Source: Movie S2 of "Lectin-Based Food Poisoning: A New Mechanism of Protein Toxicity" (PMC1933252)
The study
The authors use a laser to make holes in the plasma membrane of cultured cells, follow dye entry by time-lapse imaging, and test how plant lectins affect the cells' response to wounding.

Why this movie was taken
It is one of the comparison conditions for the laser assay, with no lectin treatment described. BS-C-1 cells (a monkey kidney epithelial line) are wounded in medium without extracellular Ca2+. The medium contains FM 1-43 (green), a dye that fluoresces only in a lipid environment such as membrane and does not cross an intact plasma membrane; green inside a cell can therefore report dye that has entered and stained internal membranes. White arrows mark the wound sites on 7 cells; circular wounds 6.7 µm across are made at the second frame. Single confocal view. The paper gives 15 s between frames and 5 min in total, which does not exactly fit the file's 26 frames, so timing is approximate. Scale bar 10 µm.

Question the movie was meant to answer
After laser wounding without extracellular calcium, does the green signal in the cells change, and if so where, when and for how long?

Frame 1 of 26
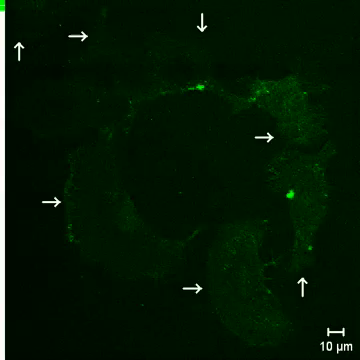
These BS-C-1 kidney epithelial cells are intact, each still enclosed by a plasma membrane that keeps FM 1-43 out of the cytoplasm. The dye slips into the outer lipid leaflet, but its charged head stops it crossing, so the ER, nuclear envelope and other internal membranes stay unstained unless the barrier is breached. The cells show just that: faint, finely speckled staining over their spread surfaces, somewhat stronger along edges and fine protrusions, with no filled interior at any of the seven marked sites. The few bright spots are probably folded membrane, endocytosed dye or adherent debris, since no wound has been made yet. The cells border a dark central area that is probably bare substrate.

The laser is about to open 6.7 µm holes. In other animal cells, Ca2+ rushing through such a tear triggers exocytosis of lysosomes and other vesicles and recruits repair proteins such as annexins, usually resealing the membrane within seconds to a minute or so. With no extracellular Ca2+, that trigger should be largely missing. The test is therefore whether dye entry, read as staining of internal membranes, stops early or continues, and whether each cell behaves alike.

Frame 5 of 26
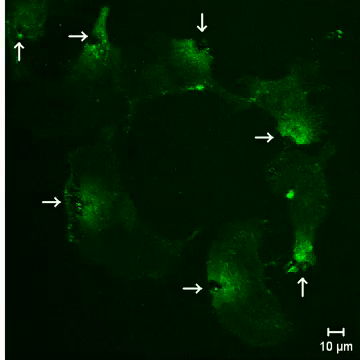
All seven cells have lost their plasma membrane barrier, and FM 1-43 is entering and staining internal membranes from each wound inward. In most cells the laser leaves a dark notch or torn edge bordered by new staining at frame 2. Two cells lag: the left-flank cell shows a gap with only a faint rim, and the corner cell has barely changed, but by frame 3 every marked cell is labelled. The cell tapering toward its wound at lower right has a ragged end, so the damage there probably goes beyond a clean hole.

The stained zone jumps most by frame 3, then creeps deeper through frame 5, roughly 40 s after wounding, while the far ends of the large cells stay dim. A freely diffusing small molecule would cross a cell in seconds, so ER and other membranes near the hole are probably capturing the dye as it enters. The continuing spread suggests open wounds, though dye already inside could also redistribute. The slower rise could reflect local saturation, so it does not yet show resealing.

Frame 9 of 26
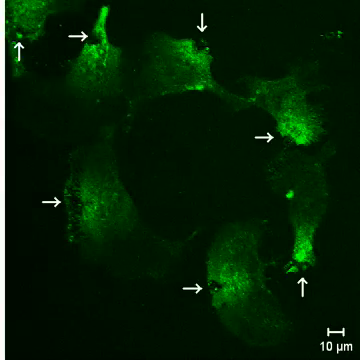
The wounded cells are still taking up FM 1-43, so their barrier has probably not been restored by about 85–105 s after wounding. In all seven cells, staining beside the wound strengthens by about 1.4- to 2-fold while also advancing into cytoplasm that was dim. Redistribution of dye already inside should have drained the wound side as it filled the far side, so net entry is the better explanation. The bare central area stays dark, which argues against a general brightness drift.

The stained fronts advance gradually, as expected if internal membranes bind dye and fill successively deeper. The left-flank cell now stains, more faintly, across to its edge facing the central gap, and the corner cell stains throughout its visible part. In the tapered cell the front has moved from about 20 to 30 µm behind the wound, leaving its broad body dim, perhaps because the narrow neck limits delivery. Notches persist at several wounds, but a notch could remain after resealing; the continuing uptake is the stronger evidence for open membrane.

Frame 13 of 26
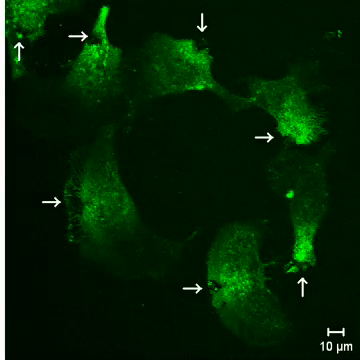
The injured cells are still accumulating FM 1-43 about 130-165 s after wounding, and most of the gain is now in cytoplasm far from the holes. The left-flank cell shows this best: staining climbs into its narrowing upper end and deepens along the edge facing the bare centre, which itself stays dark. The lower crescent-shaped cell fills toward both ends, and the top-centre cell evens out toward its far side.

Membranes beside most wounds change little, so their dye-binding capacity is probably near saturation and incoming dye passes on to deeper, emptier sites. Moving dye within the cells would fill the far regions only by draining the wound sides. Instead the wound sides hold or gain slightly and the summed staining of the group rises by about a quarter over this interval, so net entry fits better and unrepaired holes remain the likely explanation.

In the tapered cell, stain reaches only a little beyond the bright neck, into the lower body, consistent with restricted delivery. The seven cells thus differ in filling pace, and none clearly stops taking up dye.

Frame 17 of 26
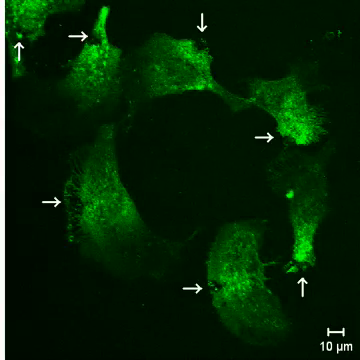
The wounded cells keep accumulating FM 1-43 about 180-225 s after injury, well past the usual resealing time in Ca2+-containing medium, so failed repair remains the best reading. The gain is gradual and still mostly distal. In the left-flank cell, internal membranes stain more strongly up to the narrow tip and along the inner edge, while the wound side holds its signal. The crescent-shaped cell is now labelled almost end to end, and the top-centre cell gains across its far side and in the thin process reaching toward its neighbour.

The group's summed staining rises by about another quarter while the wound sides do not dim, so dye is probably still entering rather than only spreading out. In the tapered cell the front creeps a few micrometres farther, to about 40 µm behind the wound; the lower body brightens while the far end of the body barely changes, so delivery through the neck still seems slow. All the cells keep their spread outlines and the notches do not visibly widen, so adhesions and cytoskeleton probably still support them despite the lost barrier.

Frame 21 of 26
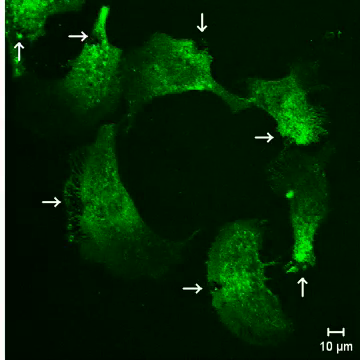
The wounded cells are still loading FM 1-43 at about 230–285 s after injury, nearly the whole recording, with no sign that any of them has restored its barrier. The gain remains slow and distal. In the left-flank cell, internal membranes stain more strongly through the narrow upper end, so labelling becomes more even across the cell. The top-centre cell now stains further into its thin far margin, the right-hand cell gains at the end away from its wound, and the crescent-shaped cell brightens modestly toward its ends. A jump at frame 20 appears in all cells together and partly reverses, so it is probably a recording effect rather than a burst of entry.

Membranes near the wounds hold roughly steady while the bare centre stays dark. As the staining evens out, dye moving between membranes inside the cell contributes to the distal gain, but the group's summed staining is still about a tenth higher than at frame 17, which redistribution alone would not readily give. The plateau near the wounds is therefore more likely saturation than late resealing.

The tapered cell's lower body gains a little more, but its far body stays dim. Besides restricted delivery through the neck, it may simply be thin there, with little internal membrane to bind dye.

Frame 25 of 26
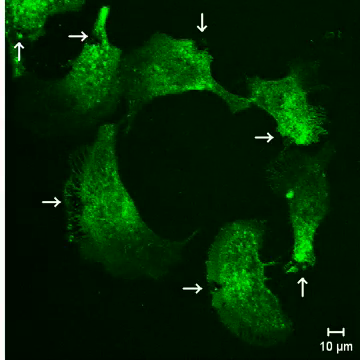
The wounded cells are still gaining FM 1-43, so they are probably still admitting it, at about 275-345 s after injury, and none shows clear evidence of a restored barrier by the end of the recording. Internal membranes in the left-flank cell gain stain along the inner margin, up the narrow end and into the dim lower lobe. The crescent-shaped cell brightens toward its lower tip, and even in the tapered cell the front reaches about 50 µm from the wound and the broad body gains slightly, so its delivery is slow rather than blocked.

In the top-centre and right-hand cells, membranes near the wounds hold steady while the staining evens out. Transfer between membranes contributes to the distal gain, but the group's summed staining rises by roughly another seventh without a loss beside the wounds, which still favours entry through open holes.

Overall, dye entered at the wounds and staining spread for minutes without a clear stop, as expected if resealing fails without Ca2+ influx. In the study's companion movie of cells wounded with Ca2+ present, by contrast, staining stops spreading by about frame 7 and then fades near most wounds, so laser holes of this size can be repaired.

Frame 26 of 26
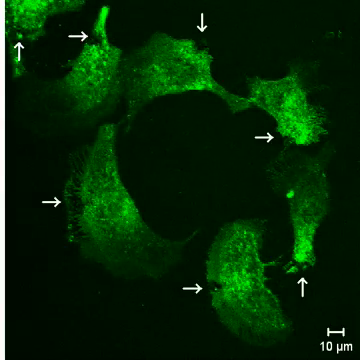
The wounded cells do not change visibly over this last interval, about 5-6 min after injury by the approximate timing. Internal membranes in all seven keep their FM 1-43 staining, and the small differences in speckle within the left-flank and upper cells are no larger than frame-to-frame noise. This does not show that the holes have closed: distal staining was already rising so slowly that one interval would add little, and membranes near saturation would look steady whether or not dye was still entering.

The retained stain also says little about the barrier, because dye bound to internal membranes would remain after resealing. The case for failed repair therefore rests on the preceding minutes: staining first rose beside the wounds and farther away together, and then the total kept climbing without loss beside the wounds. The cells end still spread and attached, with the tapered cell's broad body still dim, so their response remains uneven and their survival is unknown.

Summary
An intact plasma membrane keeps FM 1-43 in its outer leaflet. A hole lets the dye reach the ER and other internal membranes, which fluoresce as they bind it. In frame 1 the BS-C-1 cells show only faint surface staining. After wounding at frame 2, internal membranes light up beside most wounds at once, and by frame 3 (about 12-15 s later) all seven cells are stained. Through frame 9 (about 85-105 s) staining rises 1.4- to 2-fold further beside every wound after frame 5 and spreads inward, probably because membranes capture dye as it enters. From about frame 13 (130-165 s), wound-side membranes nearly level off while distal ones keep gaining. Nearly 40% of the group's total rise comes after frame 13. The left-flank and crescent-shaped cells become labelled over most of their area by frame 21 (230-285 s), with slower gains up to frame 25. Cells normally reseal such holes using Ca2+ influx; in laser-wounded endothelial cells, removing Ca2+ likewise gives continuous entry of the related dye FM4-64 (PMC9527316). Here the prolonged loading suggests that repair failed, while the cells stayed attached and broadly spread.

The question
Yes. The signal rises inside all seven cells, starting at the wounds in frames 2-3 and spreading away from them. Near the wounds it climbs fastest early and roughly plateaus after frames 9-13. Distal regions keep gaining until about frame 25, roughly 275-345 s after injury, with no visible change in frame 26. The movie answers where, when and for how long clearly, within its approximate timing. Whether the membranes stayed open is inferred: redistribution of trapped dye contributes to the late spread, but the total keeps rising to frame 25 without loss beside the wounds, which favours continued entry; dye moving to fresher membrane could still inflate that total somewhat. The companion movie with Ca2+ behaves differently: staining stops spreading by about frame 7 and then fades near most wounds. That contrast supports lack of Ca2+ as the cause, though it is one field of different cells.

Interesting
1. The left-flank cell's wounded margin becomes a band of fine strands, about 10 µm wide, outside the stained body. It appears beside the wound by frames 3-5 and its inner border then stays put, while the outer edge lies where it was before wounding. The cell body may have withdrawn at once, leaving retraction fibres, or a thin lamella may hold little internal membrane. A gradual retraction is unlikely. Confident in the pattern, low in the cause. Test: image labelled actin and plasma membrane during wounding.

2. The tapered cell's broad body stays at its starting level through about frame 16 and gains only slightly later, while its neck stays bright. The front advances from about 20 µm behind the wound at frame 5 to 35 µm at frame 13 and 50 µm at frame 25, slowing as expected for diffusion with binding. The neck may restrict or capture dye, or the body may be thin. Confident that it fills slowly, unsure why. Test: wound the neck and body of similar cells, with z-stacks and an inert soluble dye.

3. Staining is granular, most clearly in the upper-left cell. Its relative contrast there rises until about frame 8 as dye arrives and then holds steady, so the dye probably reveals organelles already present rather than progressive fragmentation, though early swelling after injury is possible. Low confidence, since noise contributes. Test: image ER and mitochondrial markers in wounded and unwounded cells.

